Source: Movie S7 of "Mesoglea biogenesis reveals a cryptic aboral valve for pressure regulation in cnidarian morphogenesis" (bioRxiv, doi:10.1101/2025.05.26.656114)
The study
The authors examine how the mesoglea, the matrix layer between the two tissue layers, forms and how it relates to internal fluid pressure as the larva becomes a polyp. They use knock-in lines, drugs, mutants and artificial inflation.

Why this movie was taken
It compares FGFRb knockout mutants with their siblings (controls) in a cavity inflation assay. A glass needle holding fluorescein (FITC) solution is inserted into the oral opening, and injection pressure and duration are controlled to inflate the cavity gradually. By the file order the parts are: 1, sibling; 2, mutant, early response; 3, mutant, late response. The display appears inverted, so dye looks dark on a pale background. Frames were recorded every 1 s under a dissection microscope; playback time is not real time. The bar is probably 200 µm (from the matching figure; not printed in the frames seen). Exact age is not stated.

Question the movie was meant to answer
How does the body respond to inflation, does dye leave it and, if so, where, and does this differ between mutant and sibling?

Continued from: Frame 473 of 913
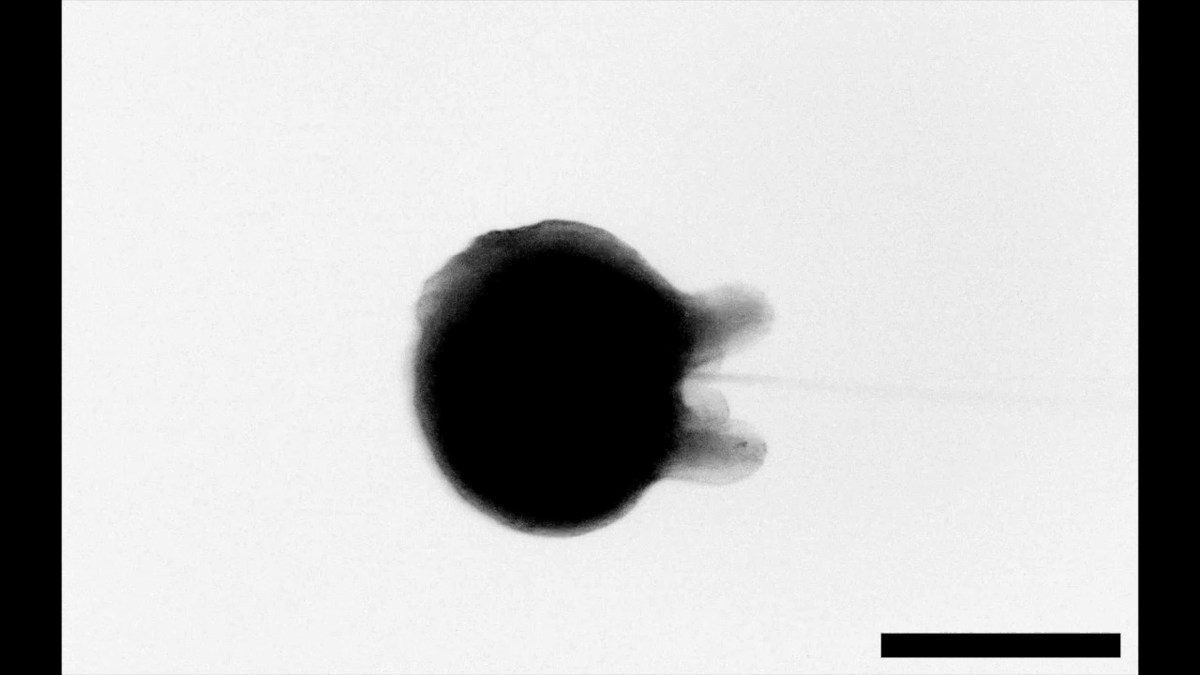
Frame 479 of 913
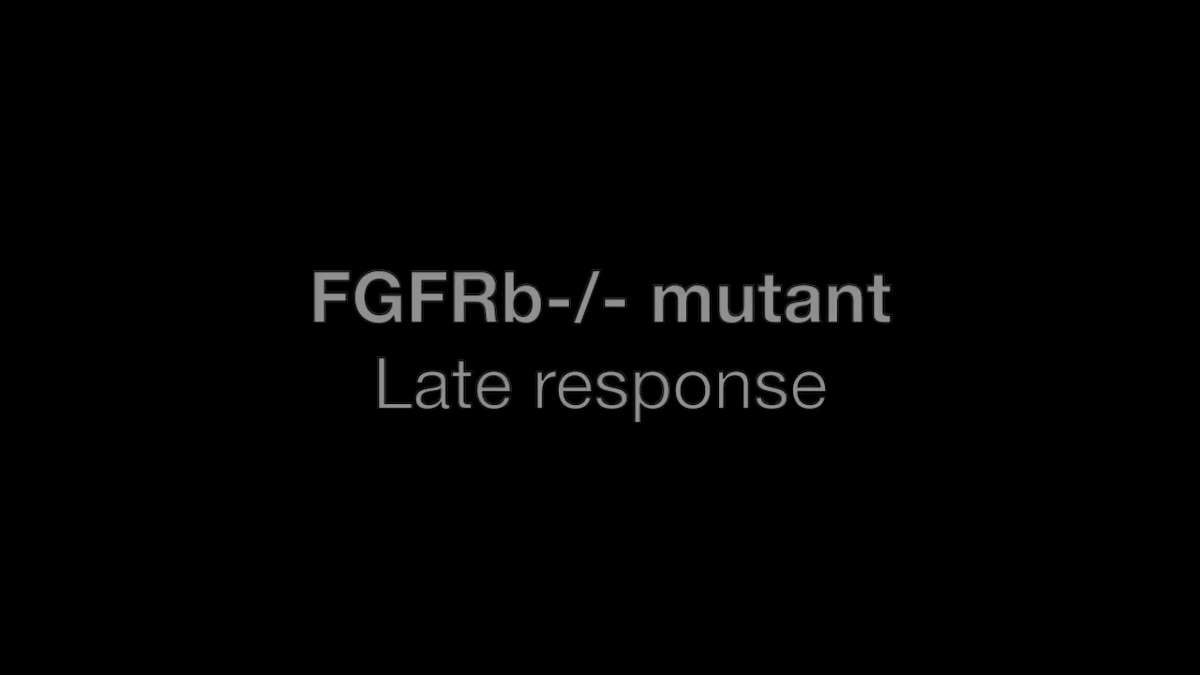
The early mutant record ends with the animal still a nearly spherical, dye-filled sac and no FITC plume at the pole, flank or mouth, so neither release nor recovery was captured. The title now introduces the mutant's late response, but no animal is visible yet.

From their outlines, the mutant has taken in enough to bring its volume to roughly two and a half times its start, close to the relative volume at which the sibling vented. A similar degree of filling has therefore not opened an aboral outlet here, although equal volume need not mean equal pressure. A more compliant wall, or a relaxed one, would hold the same volume at lower pressure.

A late aboral plume would point to a higher threshold rather than a missing outlet. Continued swelling, then escape through the mouth or an irregular flank rupture, would favour loss of the aboral route. The gap between the two records is unstated, as is whether this is the same animal.

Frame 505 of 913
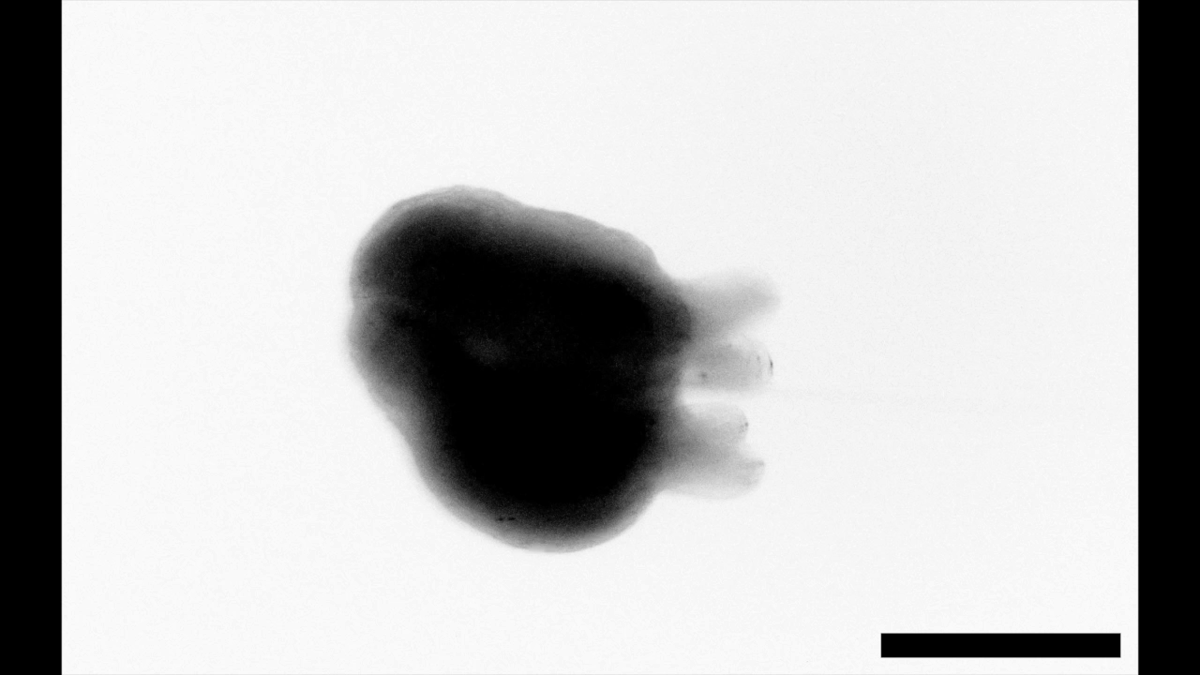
The mutant is still holding its fluid at the start of the late record, and its wall now bulges unevenly. If this is the same animal and the bar is unchanged, the body has grown from roughly 230 by 265 µm to about 280 by 305 µm. One flank balloons, while a narrower aboral end is displaced toward the other. At shared internal pressure, uneven distension suggests local differences in wall stiffness or muscle tone, though a tilted body could exaggerate it.

A shallow notch with a pale line running inward marks the probable aboral pole. It may be a fold held by contracted muscle or mesentery attachments, and no FITC leaves there. The mouth and flanks also show no plume, and the tentacles remain only weakly filled.

The rough volume is now probably at least as large as the sibling's while venting. Insufficient filling is therefore a weaker explanation for retention, which favours a missing or more resistant outlet. Depth and pressure remain unknown, and this single view cannot show whether swelling continues.

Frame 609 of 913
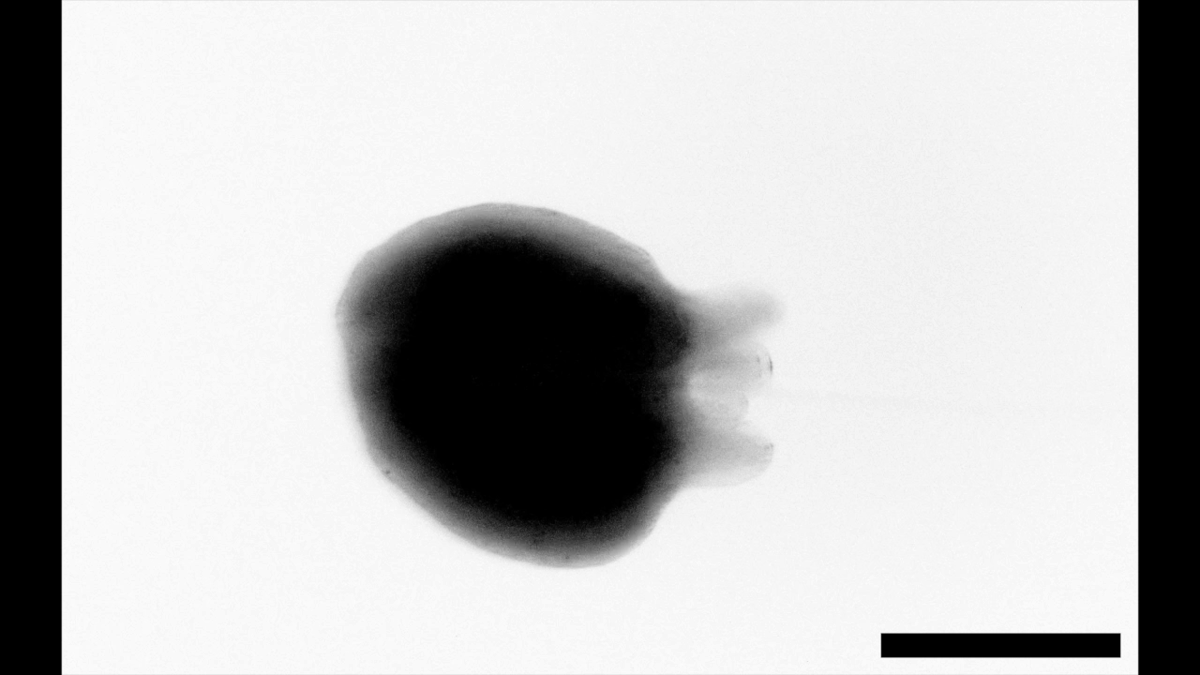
The mutant keeps swelling and retaining fluid, and rising internal pressure is probably smoothing its uneven wall into a taut ovoid. The outer dimensions change little, to about 290 by 305 µm, because most of the added volume fills the concave flank beside the aboral end. The aboral notch flattens first, then its pale internal line fades and FITC fills the paler centre, consistent with a fold or mesentery being pushed aside.

That reversibility makes a fixed stiff band less likely than muscle tone or folding as the cause of the uneven shape at frame 505. Yielding muscle and passive unfolding would look alike here. Surface granules and tentacles shift together, so a slight roll of the body probably contributes.

No plume leaves the pole, flanks or mouth, even with the pole now smooth and distended. A contracted aboral fold holding the outlet shut therefore explains retention less well, strengthening the case for an absent or more resistant outlet, though pressure remains unknown.

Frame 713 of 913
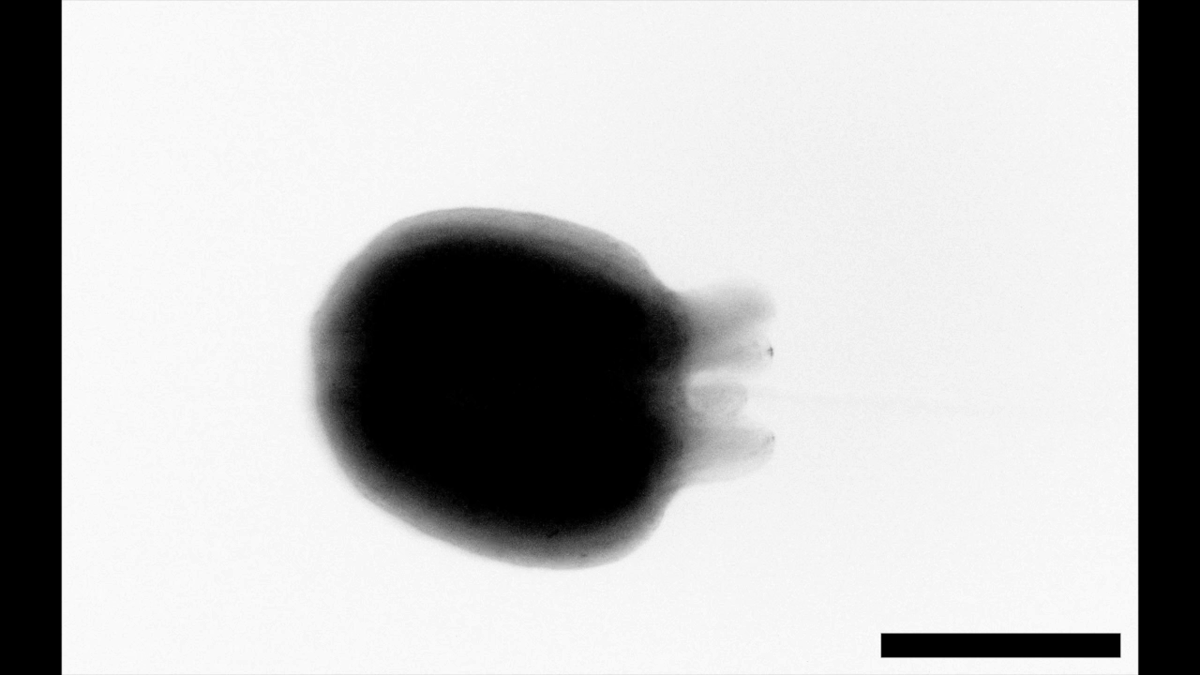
The mutant keeps accepting fluid without venting, and the newly smoothed aboral region now bulges outward. The body lengthens steadily from about 290 to 310 µm while its width stays near 300 µm. FITC moves closer to the aboral wall as the last angular shoulder rounds off. Aboral muscle relaxation or slow stretching of tissue and mesoglea would fit; a slight roll, suggested by the shifting tentacles, may contribute.

Estimated from its outline, and assuming this is the same animal, its volume is now roughly fourfold its start, well beyond the roughly two-and-a-half-fold increase at which the sibling vented. Yet no plume leaves the pole, flanks or mouth. At equal pressure, this broad, blunt pole should also carry more wall tension than the sibling's narrower end. Both points strengthen the case for an absent or much more resistant outlet, although pressure is unmeasured.

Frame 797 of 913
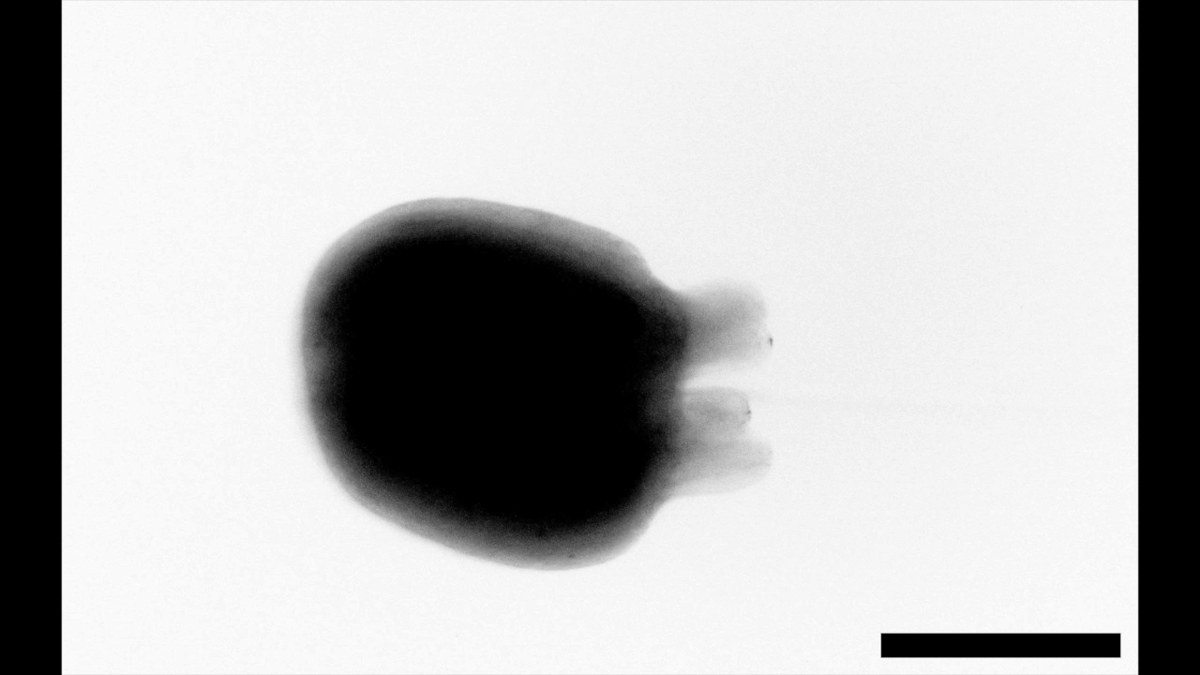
The mutant's body wall is now probably being stretched in both directions as the cavity accepts still more fluid without venting. From frame 609 to 713 the body mostly reshaped and lengthened; here length rises from about 310 to 320 µm and width from about 300 to 310 µm, gradually and without a jump. Only in the last few frames does the aboral edge stop advancing and draw back by a few micrometres. With few folds left to smooth out, ectoderm, mesoglea and gastrodermis are probably thinning as their area grows, though these frames cannot resolve cell shape. The steady yielding could be viscoelastic creep of the matrix, muscle giving way, or simply continued inflow.

The same outline estimate adds just under 10%, bringing the mutant to roughly four and a half times its starting volume if this is the same animal. The aboral pole is broad and smooth, yet no FITC escapes there, at the mouth or along the flanks. The case for an absent or much more resistant outlet strengthens further. The tentacles rearrange around the sealed mouth, through a slight roll, muscle activity or oral stretching.

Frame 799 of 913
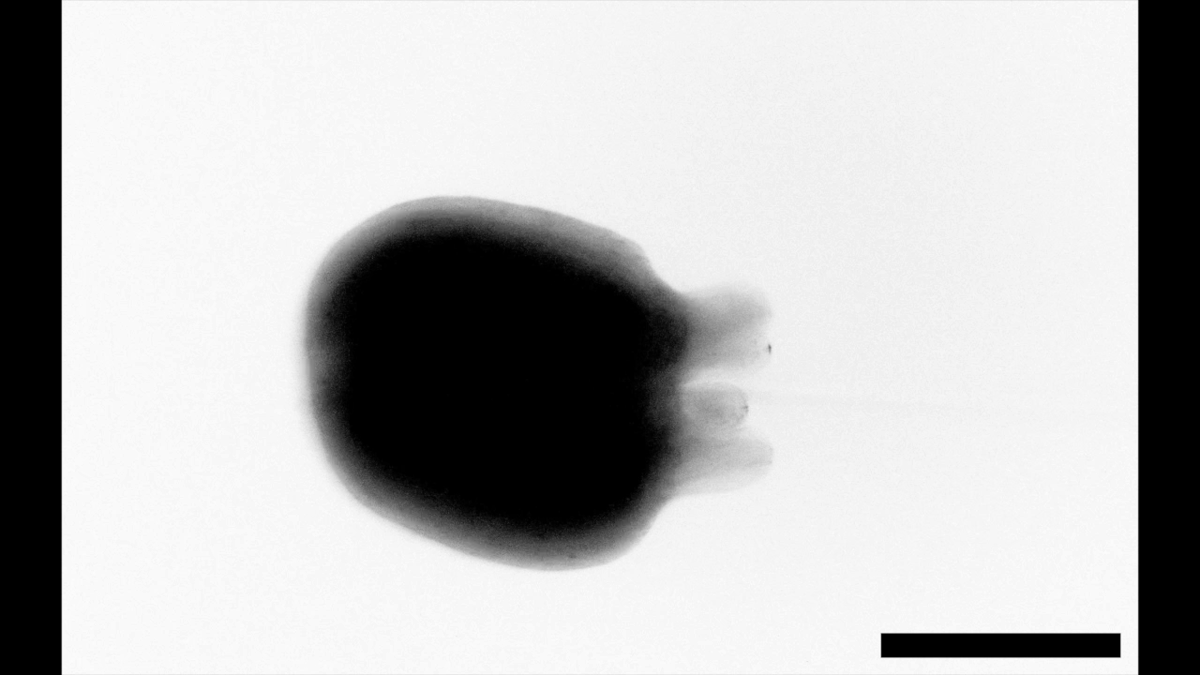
The mutant remains fully inflated and is still not venting. Its aboral edge draws about 3 µm nearer the mouth over these two frames, continuing a small retreat that began a few frames earlier, while its girth hardly changes. A brief longitudinal muscle contraction or a slight body roll would fit, and the shift is too small to show that swelling has stopped or the wall is recoiling. The tentacles shift a little, and the middle one looks shorter and rounder, as if turning end-on or contracting, which also fits a slight roll.

A faint line extends from the mouth along the needle's likely path. It was already present, so it is probably the needle rather than escaping FITC. No cloud forms at the mouth, aboral pole or flanks, so the case for an absent or more resistant outlet is unchanged.

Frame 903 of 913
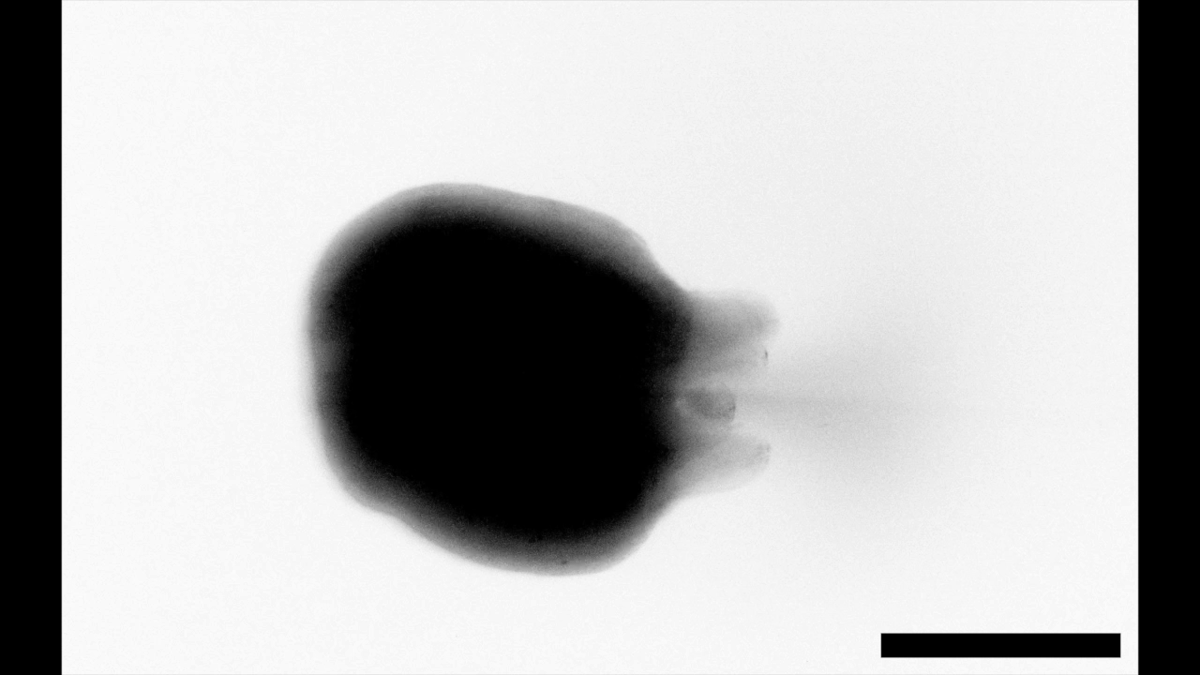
The mutant's oral seal has begun to fail, and cavity fluid now escapes through the mouth rather than the aboral pole. A faint FITC wisp is detectable between the tentacles from about frame 819, is clear by 851, and becomes a diffuse fan about 180 µm long by 903. This steady growth from the mouth suggests leakage around the needle, which may itself weaken the seal. The cloud holds far less dye than the sibling's, so the leak is probably slow.

The body does not deflate. Girth rises from about 310 to 325 µm, and swelling levels off only near frame 889, so inflow exceeds loss at first and later roughly matches it. Just before the wisp, up to about frame 811, the aboral edge draws roughly 5 µm toward the mouth while girth increases. Longitudinal muscle contraction could therefore have raised pressure and helped force the mouth, though a roll, also suggested by the regrouping tentacles, would look similar. A shallow concavity beside the aboral end develops only after the leak has started, so it is more likely a consequence or a separate local contraction than the trigger.

With the pole and flanks still dye-free, oral escape is the outcome I said would favour loss of a working aboral outlet. One animal with unmeasured pressure cannot distinguish a missing pore from one that fails to open.

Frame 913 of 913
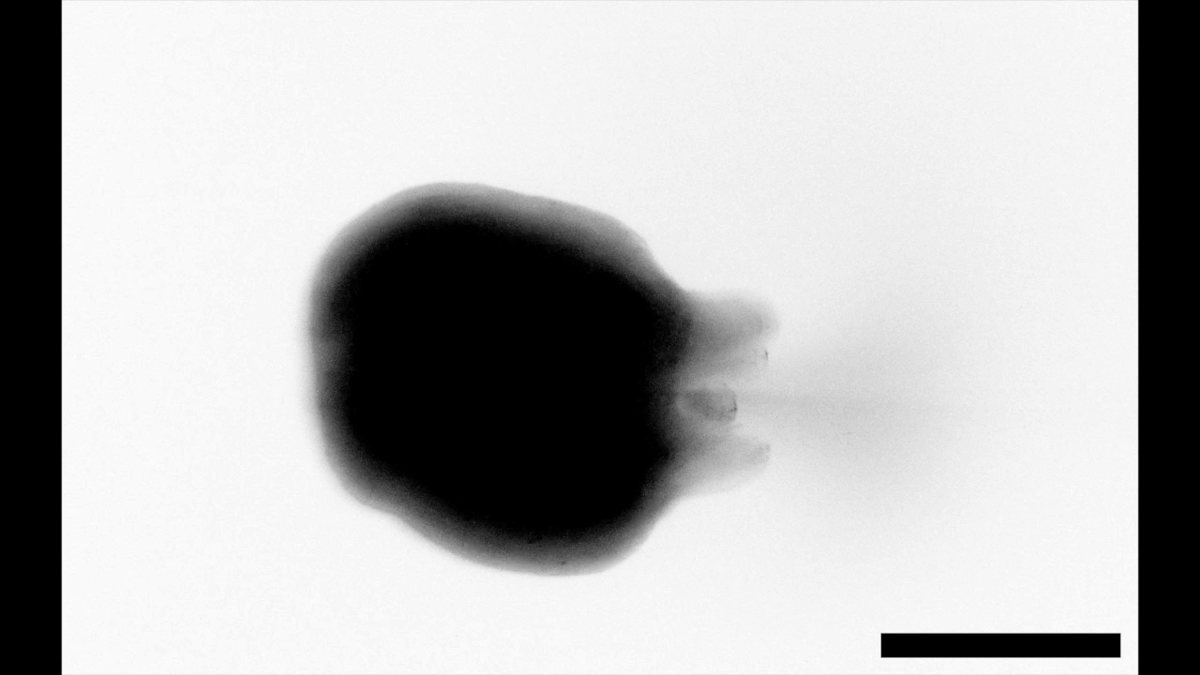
The mutant ends the record still inflated and still without aboral release; the only escape route seen is its mouth. Body length and girth hold at about 315 and 325 µm, and the shallow concavity beside the aboral end hardly changes, so the small oral leak is not emptying the cavity. Over these ten frames the FITC fan spreads outward and its densest part thins slightly, while the signal close to the tentacles stays nearly constant and the total dye outside still rises by about a tenth. The mouth is therefore still leaking, a little more slowly than before, perhaps because it is partly resealing or injection is easing.

The sibling vented a dense cloud at its aboral pole, whereas this mutant swelled into a broad sac and later leaked faintly around the needle. That contrast supports FGFRb being needed for a working aboral outlet. One animal per genotype, with unmeasured pressure, cannot show whether the mutant's outlet is missing, closed or harder to open, and the sibling's outlet was never seen to reseal.

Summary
The *Nematostella* body is a two-layered sac whose cavity fluid can act as a hydrostatic skeleton, with muscle and mesoglea resisting stretch while the mouth retains fluid. Times are movie frames, since real elapsed time is uncertain. In the sibling, FITC filled the aboral cavity from about 121 and the body stretched from about 265 by 155 µm to 405 by 210 µm. Between 177 and 179 dye burst from the aboral pole, and it kept flowing at a nearly steady rate through 239 while body size changed little, so outflow probably balanced inflow. The FGFRb mutant filled early in its first record (271-473), widened and became nearly spherical without visible release. In the late record (505-913) it smoothed and swelled to about 315 by 325 µm, then leaked faintly through the mouth from about 819.

By rough outline estimates the sibling vented at about 2.5 times its starting volume. The mutant reached that relative volume by 473 without venting, and about five times its start by the end, if both records show one animal.

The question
The movie answers partly. The sibling stretches and then releases dense FITC locally at the aboral pole, sustained while the mouth stays sealed (frames 179-239, clearest at 239). The mutant swells further without visible aboral release (473, 713), and its only visible escape is a faint late leak around the needle (819-913). So the difference in these animals is clear and supports FGFRb being needed for a working aboral outlet. The outlet itself is never resolved here and its closure never seen. The study's companion movies favour a pore over a tear: an inflated primary polyp releases at the pole, refills with it shut, then releases again (Movie S6), and an untreated control polyp sheds particles from its aboral end without any needle (Movie S3). With unmeasured pressure and one animal per genotype, a missing outlet, a closed one and a higher threshold all remain possible for the mutant.

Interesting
1. The sibling stayed elongated, lengthening about 1.5-fold and widening about 1.3-fold, whereas the mutant shortened and widened into a sphere (157, 473). FGFRb loss may weaken circumferential resistance in ring muscle or mesoglea, or the mutant may simply lack pressure relief; in Movie S6 a younger, late-transition animal also rounds up before it leaks near its aboral end. Low to moderate confidence, because starting posture differed. Inflate both to matched pressures below venting, with muscles relaxed, and image F-actin and matrix.

2. The sibling's body held nearly constant size while dye left it at an almost even rate (217-239), suggesting an outlet that caps pressure. Moderate confidence in the plateau, low in regulation. Record cavity pressure through repeated inflations: a valve should open at a similar pressure and reseal, whereas a tear should open more easily the second time.

3. The mutant's aboral edge drew back slightly and its girth rose just before the oral leak began (795-819), and a concavity beside the aboral end appeared only once the leak was under way (843-903). Muscle may still contract under heavy load and help force the mouth open. Low confidence, since body roll or needle leakage could explain it. Compare relaxed and unrelaxed mutants, with calcium imaging and a side view.

